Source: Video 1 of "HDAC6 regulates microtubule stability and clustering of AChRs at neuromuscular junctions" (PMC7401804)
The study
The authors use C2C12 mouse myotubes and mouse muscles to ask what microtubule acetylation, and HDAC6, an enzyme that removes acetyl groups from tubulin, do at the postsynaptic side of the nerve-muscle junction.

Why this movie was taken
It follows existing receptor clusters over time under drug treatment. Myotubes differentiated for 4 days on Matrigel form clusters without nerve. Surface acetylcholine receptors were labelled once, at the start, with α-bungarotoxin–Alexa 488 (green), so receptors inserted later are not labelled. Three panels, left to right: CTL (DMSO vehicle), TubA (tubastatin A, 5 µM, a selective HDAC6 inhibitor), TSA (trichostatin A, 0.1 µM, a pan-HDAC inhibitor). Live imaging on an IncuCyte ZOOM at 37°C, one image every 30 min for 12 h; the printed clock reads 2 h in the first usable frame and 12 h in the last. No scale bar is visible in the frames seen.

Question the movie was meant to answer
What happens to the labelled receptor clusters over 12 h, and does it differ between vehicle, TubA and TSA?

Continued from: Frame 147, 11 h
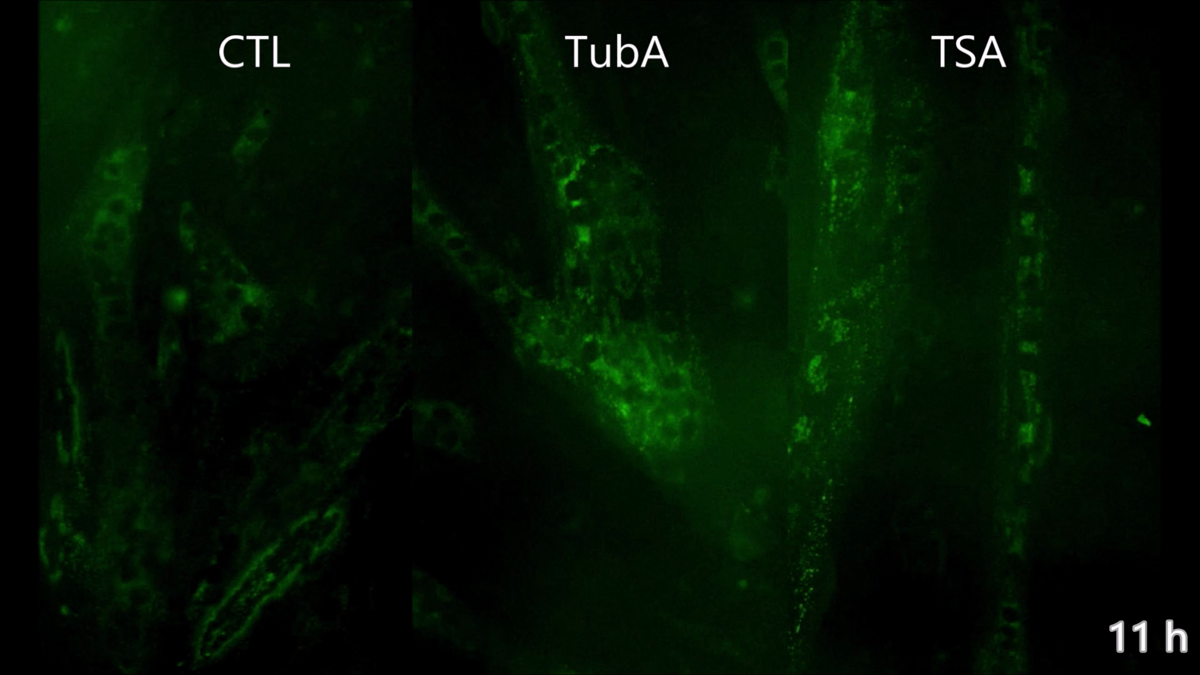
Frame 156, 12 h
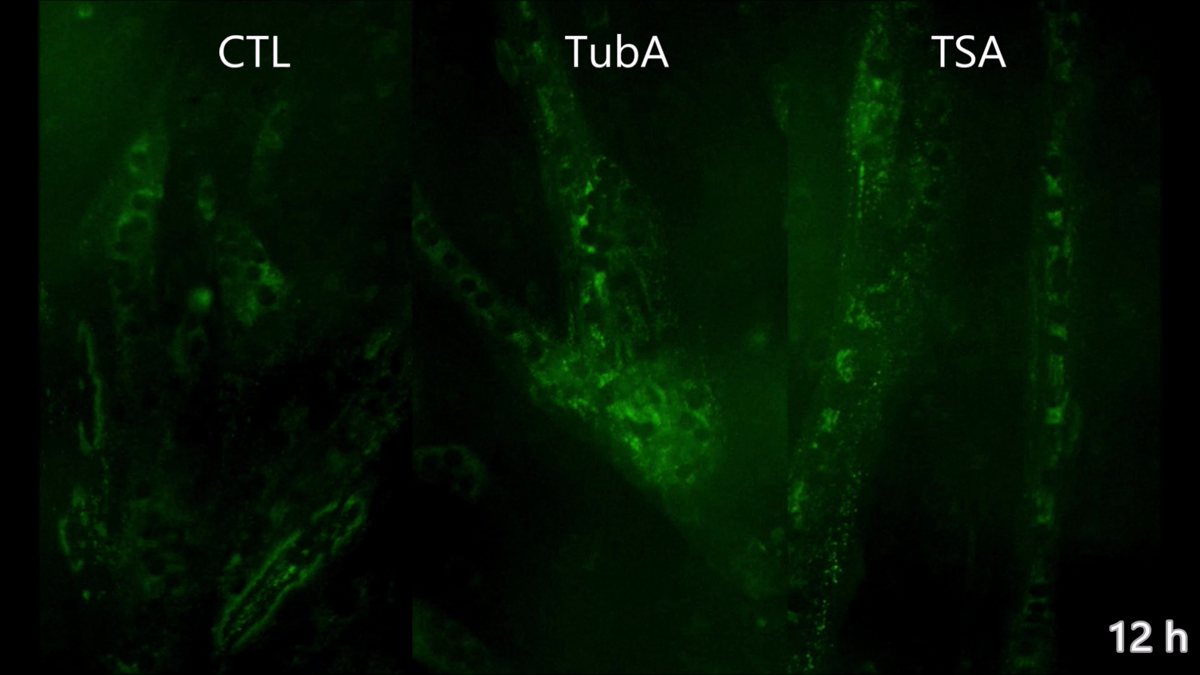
By 12 h, the vehicle scaffold still holds original receptors in the larger paired ring, with both long rims and bright spots between them, and its rims have lost about a third of their starting signal. The drug-treated clusters followed from the start have mostly not reassembled. At the former long TubA oval, label remains in granules and patches edging round, probably nuclear areas, which fits endosomes or scattered microclusters.

In the wide TSA myotube, the compact patch reopens into a thick arc and keeps that shape in two successive images. Because it gathered only during the recording and has alternated between arc and disc, it is probably label around a nucleus rather than a ring fragment. The narrow TSA myotube keeps its blocks between nuclei, with its side arc now faint.

The movie therefore favours faster loss of rim organisation in the inhibitor fields. Shared HDAC6 inhibition, perhaps through more acetylated microtubules altering receptor trafficking or anchorage, could explain this. However, microtubules are unlabelled, TSA has other targets, part of the TubA myotube rounded up and took its clusters with it, smaller vehicle clusters have lost about half their contrast, and one unevenly focused field per condition cannot settle it.

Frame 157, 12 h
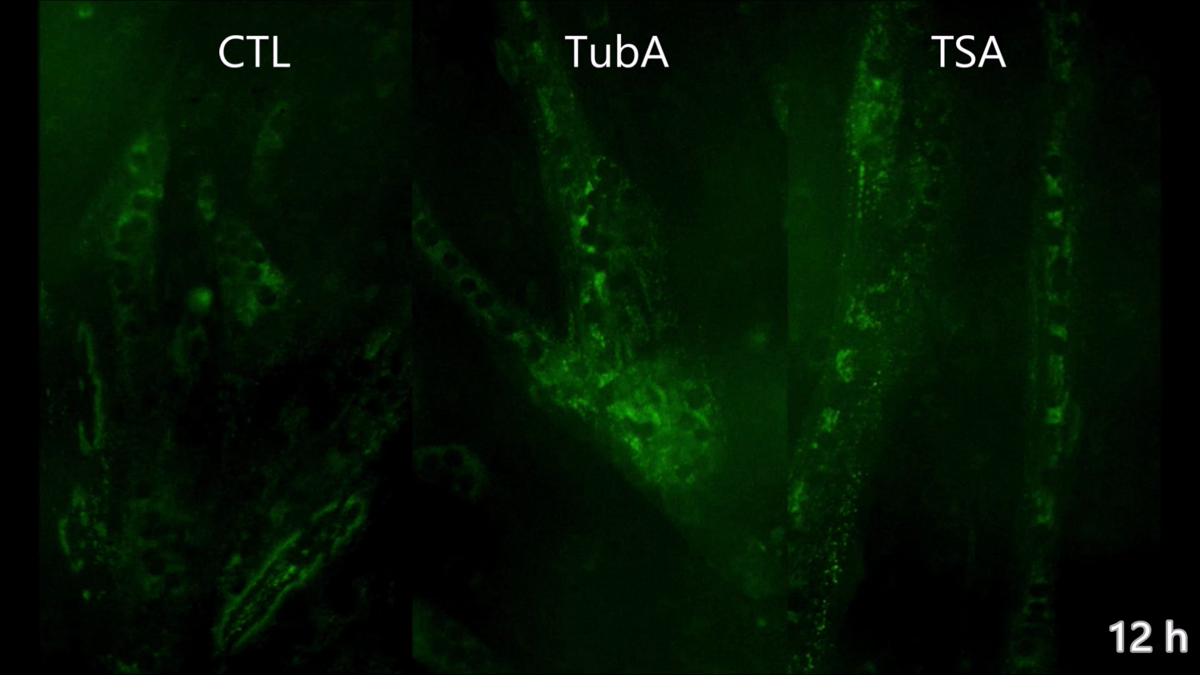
The labelled receptors do not visibly redistribute here: the larger paired vehicle ring keeps both rims and its central spots, the former TubA oval remains granules and patches edging probable nuclei, and the wide TSA myotube keeps its thick arc and scattered puncta. Even the small puncta, which usually shift or change focus between images, match one by one, and the fields do not move. This is the last image held on screen, so it does not show that receptor trafficking has stopped. The reading is unchanged: this movie favours better retention of rim organisation in vehicle than in either inhibitor field, without showing whether the lost receptors dispersed or were internalised.

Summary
These myotubes build receptor clusters without nerve. Rapsyn and cortical actin are known to trap receptors there against escape and endocytosis. The one-time bungarotoxin label follows only the original receptors. At 2 h, rings with receptor-poor centres are present in all three conditions, and most persist through 5 h, when their rims have dimmed by similar amounts. Labelled puncta then multiply in every condition, earlier in TubA and TSA, with vehicle level by 6-7 h. By 7 h, the upper ring of the wide TSA myotube has less than half its starting contrast, while the long TubA oval and the lower narrow TSA ring remain recognisable. From about 4 to 9 h, the tapered end of the TubA myotube draws back and rounds into a nucleus-packed mass, and the paired ovals on it crumple and are lost. The long TubA oval, outside that mass, fades to granules between 8 and 9 h. At 12 h, drug-treated myotubes hold label mostly in granules around and between round, probably nuclear areas, including a TSA patch that gathered where no cluster had been. The larger vehicle ring keeps its rims, at about two thirds of their starting signal, but its centre fills with spots; smaller vehicle clusters break and lose about half their contrast. Receptors probably escaped their traps and were partly endocytosed, but the movie cannot separate these steps.

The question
Partly. Original receptors stay in organised rims longer in vehicle than in TubA or TSA. At 2 and 5 h the conditions overlap; 7 h shows early TSA loss; 10 and 12 h show the contrast best. Vehicle is not static: the difference is one of degree, and puncta alone do not separate the treatments. The two inhibitors end broadly alike, which is compatible with shared HDAC6 inhibition but does not prove it. Part of the TubA loss goes with retraction of the myotube, which this single field cannot tie to the drug. Earlier work is summarised as showing that microtubules matter for adding new receptors to clusters but not for maintaining existing ones (PMC8430516), and in the companion movie several rings are still visible at 12 h in nocodazole. In mouse muscle, HDAC6 inhibition is reported to make receptor distribution more compact (PMC9675748), so loss of old label here need not mean loss of the whole cluster. One field per condition, shifting focus and unlabelled microtubules limit the answer. Times are approximate, because the movie shows 3-4 new images per clock hour, not the two expected at 30-min intervals.

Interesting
1. The receptor-poor centres fill. In the long TubA oval this starts at 3-4 h on the clock; in the larger vehicle ring spots appear at about 5 h, and by 11 h the interior is nearly as bright as the rims. Receptors may move inward from the rims or gather in endosomes beneath. The filling is clear; its location and any drug effect on timing are uncertain. Confocal imaging with surface quenching or an acid-stable pH sensor would distinguish these.

2. Puncta form a beaded row along the lower wide TSA myotube at 10 and 12 h. They may follow microtubules or an edge of the membrane. I am moderately sure of the alignment, not its cause. The companion nocodazole and taxol fields, which are dimmer, show no comparable build-up of puncta, which fits a need for dynamic microtubules but is weak evidence. Live tubulin and Rab5/Rab7 markers, with brief nocodazole, would test it.

3. The long TubA oval stays organised until about 8 h and is lost by 9-10 h. The lag could mean that inhibition hinders upkeep or recycling rather than directly breaking anchors, or that the nearby myotube retraction reached it. Confidence is low, because drug timing relative to the clock is not shown. Drug washout, second-colour bungarotoxin for new receptors, rapsyn imaging and acetyl-tubulin time courses, in many fields scored for retraction, would test it.

